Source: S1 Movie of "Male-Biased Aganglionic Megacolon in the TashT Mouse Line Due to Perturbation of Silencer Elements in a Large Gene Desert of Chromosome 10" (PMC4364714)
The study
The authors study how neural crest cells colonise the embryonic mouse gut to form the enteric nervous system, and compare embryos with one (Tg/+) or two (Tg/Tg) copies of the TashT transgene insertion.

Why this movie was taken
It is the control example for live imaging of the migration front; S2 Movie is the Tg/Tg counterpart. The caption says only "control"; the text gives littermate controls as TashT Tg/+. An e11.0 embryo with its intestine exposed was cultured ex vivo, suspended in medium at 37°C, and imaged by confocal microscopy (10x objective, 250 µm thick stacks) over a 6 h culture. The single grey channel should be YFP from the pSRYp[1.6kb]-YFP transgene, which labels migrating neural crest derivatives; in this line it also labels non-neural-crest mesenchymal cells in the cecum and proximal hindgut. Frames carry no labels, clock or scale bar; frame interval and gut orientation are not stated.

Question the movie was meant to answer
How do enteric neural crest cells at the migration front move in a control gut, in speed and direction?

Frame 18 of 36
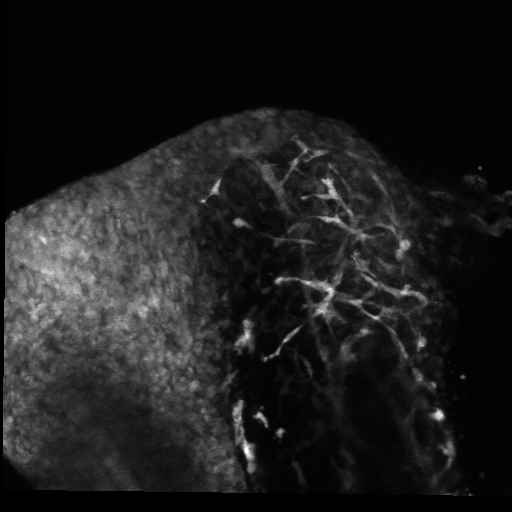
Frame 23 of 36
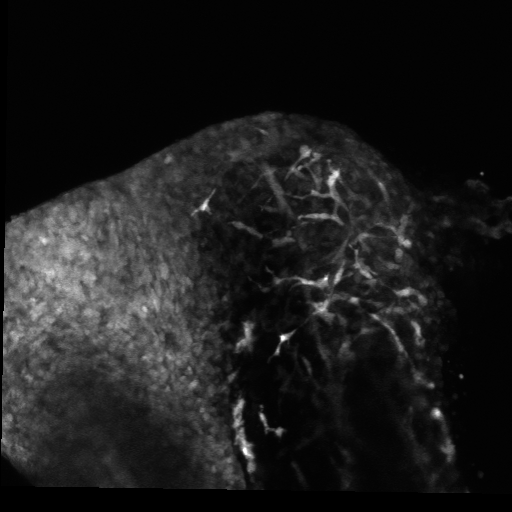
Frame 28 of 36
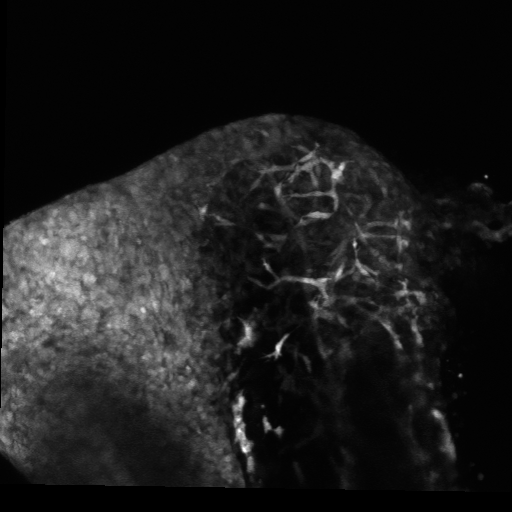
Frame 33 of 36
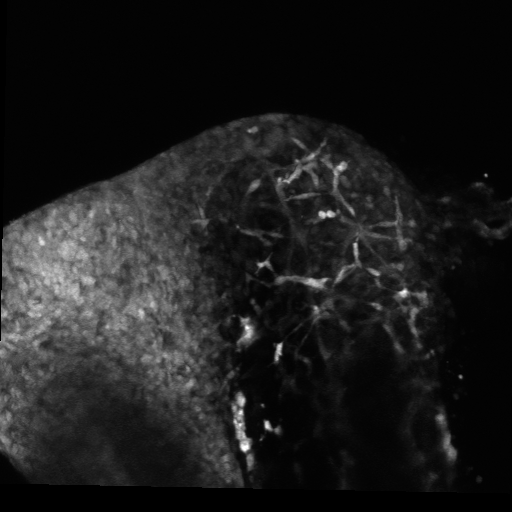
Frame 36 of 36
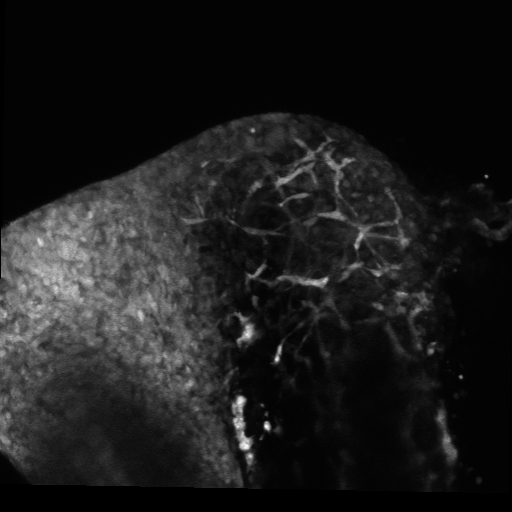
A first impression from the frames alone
A front cell retreats, rounds and probably divides, and the daughter nearer the cecum becomes the next leader. Seen: the smaller forked cell loses its protrusions and rounds (17-20), becomes two adjoining bodies (21), then a rod (22-25). The rod parts, and its cecal-side half reaches and passes the stalled old leader. Established: enteric crest cells proliferate while migrating, and mitotic rounding removes protrusions. Inference: division near the front may reset polarity and supply a new leader, so an apparent retreat is partly mitosis and could bias speed tracking of front cells. The unequal bodies and later crossings leave the lineage uncertain.

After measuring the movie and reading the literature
A crest cell backs up, divides, then advances
In one living mouse gut, a nerve-precursor cell near the invading front stood still, slid back about one body length as it rounded up, almost certainly split in two, and its forward half then crawled past the cell that had been furthest ahead.

What cannot be tested here: there is no nuclear label, no z-data and only one front cell showing the whole sequence. The idea that division restarts advance came out against in the only other clear division: that cell moved 5.4 px away from the cecum while rounding and kept going away afterwards. Restarted advance is 1 of 2 divisions in this movie and 0 of 1 other movie.

What is seen is nevertheless clear. A crest cell at the tip of its own thin strand is forked and makes no net progress toward the cecum for fifteen frames (+0.1 px). As its front forks vanish, its soma moves back 17.8 px in four frames, close to its 20-25 px length, while tissue beneath shifts about 0.2 px in x. It becomes compact but keeps a trailing process. In frame 21 it is two bodies; they lengthen, stay joined by a thin bridge in frames 25-26 and are apart by 27-28. The front body travels 41.7 px toward the cecum, and its tip passes the stationary older leader at about frame 32.

Division is the best explanation (about 0.90). A second cell in the movie shows the same compaction and split. Against: the target's thresholded light falls about 20% at the split, and a mutant-movie sphere stays round about ten frames without splitting. An identity swap where daughter meets leader remains possible (about 0.12): brightness favours none but the two are equally bright at frame 32.

A polarity reset is not supported: the front daughter kept the mother's earlier place and heading. Unequal division is not shown (54-61% front). Nor is the proposed speed bias: mean step is 2.57 px/frame with the mitotic interval and 2.37 without. Mitosis added a backward excursion, nothing slower.

S4 Fig of the source is this field, and its yellow track follows this cell as one path through the split, with the same loop. Methods concede leapfrogging; the passages read do not mention front division.

Nearest known: Young et al. (PMC4101823) report that mouse enteric crest cells often keep advancing after rounding to divide, and that cells reverse suddenly. In zebrafish trunk crest the daughter ahead keeps the lead (PMC9214262). What is left as new is one example of a backward slide during rounding followed by the front daughter overtaking. Deciding test: nuclear and membrane labels in 3D over many chain-tip divisions.

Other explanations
(a) Two cells overlapping from the start, then parting: one soma in frames 1-16, rounding before the split and a stretched bridge speak against it; a possible second lobe in frame 17 speaks for it. About 0.07.
(b) Retraction, blebbing, death or photodamage: S2 shows rounding without division, and light drops at frame 21. Against: both bodies elongate within 2-3 frames and the front one migrates. About 0.03.
(c) Identity swap at contact. Tested by brightness: leader sum falls smoothly 3363, 2928, 2210, 1939 in frames 30-33 while the front body stays at 3415, 3622, 3804, 3425, which mildly favours no swap; but peaks are equal at frame 32 (59 and 60), so brightness cannot exclude it. The authors' tracks agree with no swap. About 0.12.
(d) Tissue drift posing as retreat: 0.2 px against 17.8 px. Rejected.
(e) Ordinary reversal of a front cell merely coincident with mitosis: not excluded. Young et al. report sudden reversals and random walks of solitary wavefront cells. Retreat and rounding start together (frame 16), but this is one cell.
(f) A labelled mesenchymal cell rather than crest: the line labels such cells near the cecum (S2 Fig). The forked, chain-linked shape resembles the Ret-positive front cell of S1 Fig c, and the authors tracked it as crest. Unlikely.

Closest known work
Nearest: PMC4101823 (Young 2014; opened by passages): live mouse enteric crest. Cells rounded for division often continue to advance caudally (its Fig 2D); cells suddenly reverse; solitary wavefront cells random-walk. Same: organ, cell type, division during migration. Differs: this cell moved back while rounding; I found no sentence on which daughter leads. Left as new: one example of backward slide during rounding followed by the front daughter overtaking.
PMC9214262 (opened by passages): zebrafish trunk crest leaders divide into a larger distal daughter that keeps leadership and a smaller proximal follower (n=27 leaders for division plane). Same: the daughter ahead leads. Differs: species, crest population, single-file chains, clear size asymmetry.
PMC9129880 (opened by passages): leader progenitor divides unequally; most leaders divide during migration.
PMC4364714 (source; opened): plots this track without comment.
PMC7423972 (not opened; abstract only): mechanics of mitotic rounding.

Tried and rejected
Tissue drift as the retreat (rejected). Repeated or spliced frames (none). Speed bias: removing frames 15-24 lowers, not raises, mean step. Division restarting advance: second division went the other way. Marked unequal division: 54-61% front share just after the split does not establish it. Brightness as an identity test: mildly favours no swap, not decisive. Automatic neck search failed in frame 21. Plain thresholding failed on the front body from frame 28 (cecal haze), replaced by background-subtracted tracking. Tracking of the second cell before frame 26 and after 33 is mixed with neighbours. S2: a sphere at (338,203) is round from about frame 26 to 36 and two other cells round up without splitting; slow mitosis, death or photodamage cannot be told apart, and no genotype claim is made.

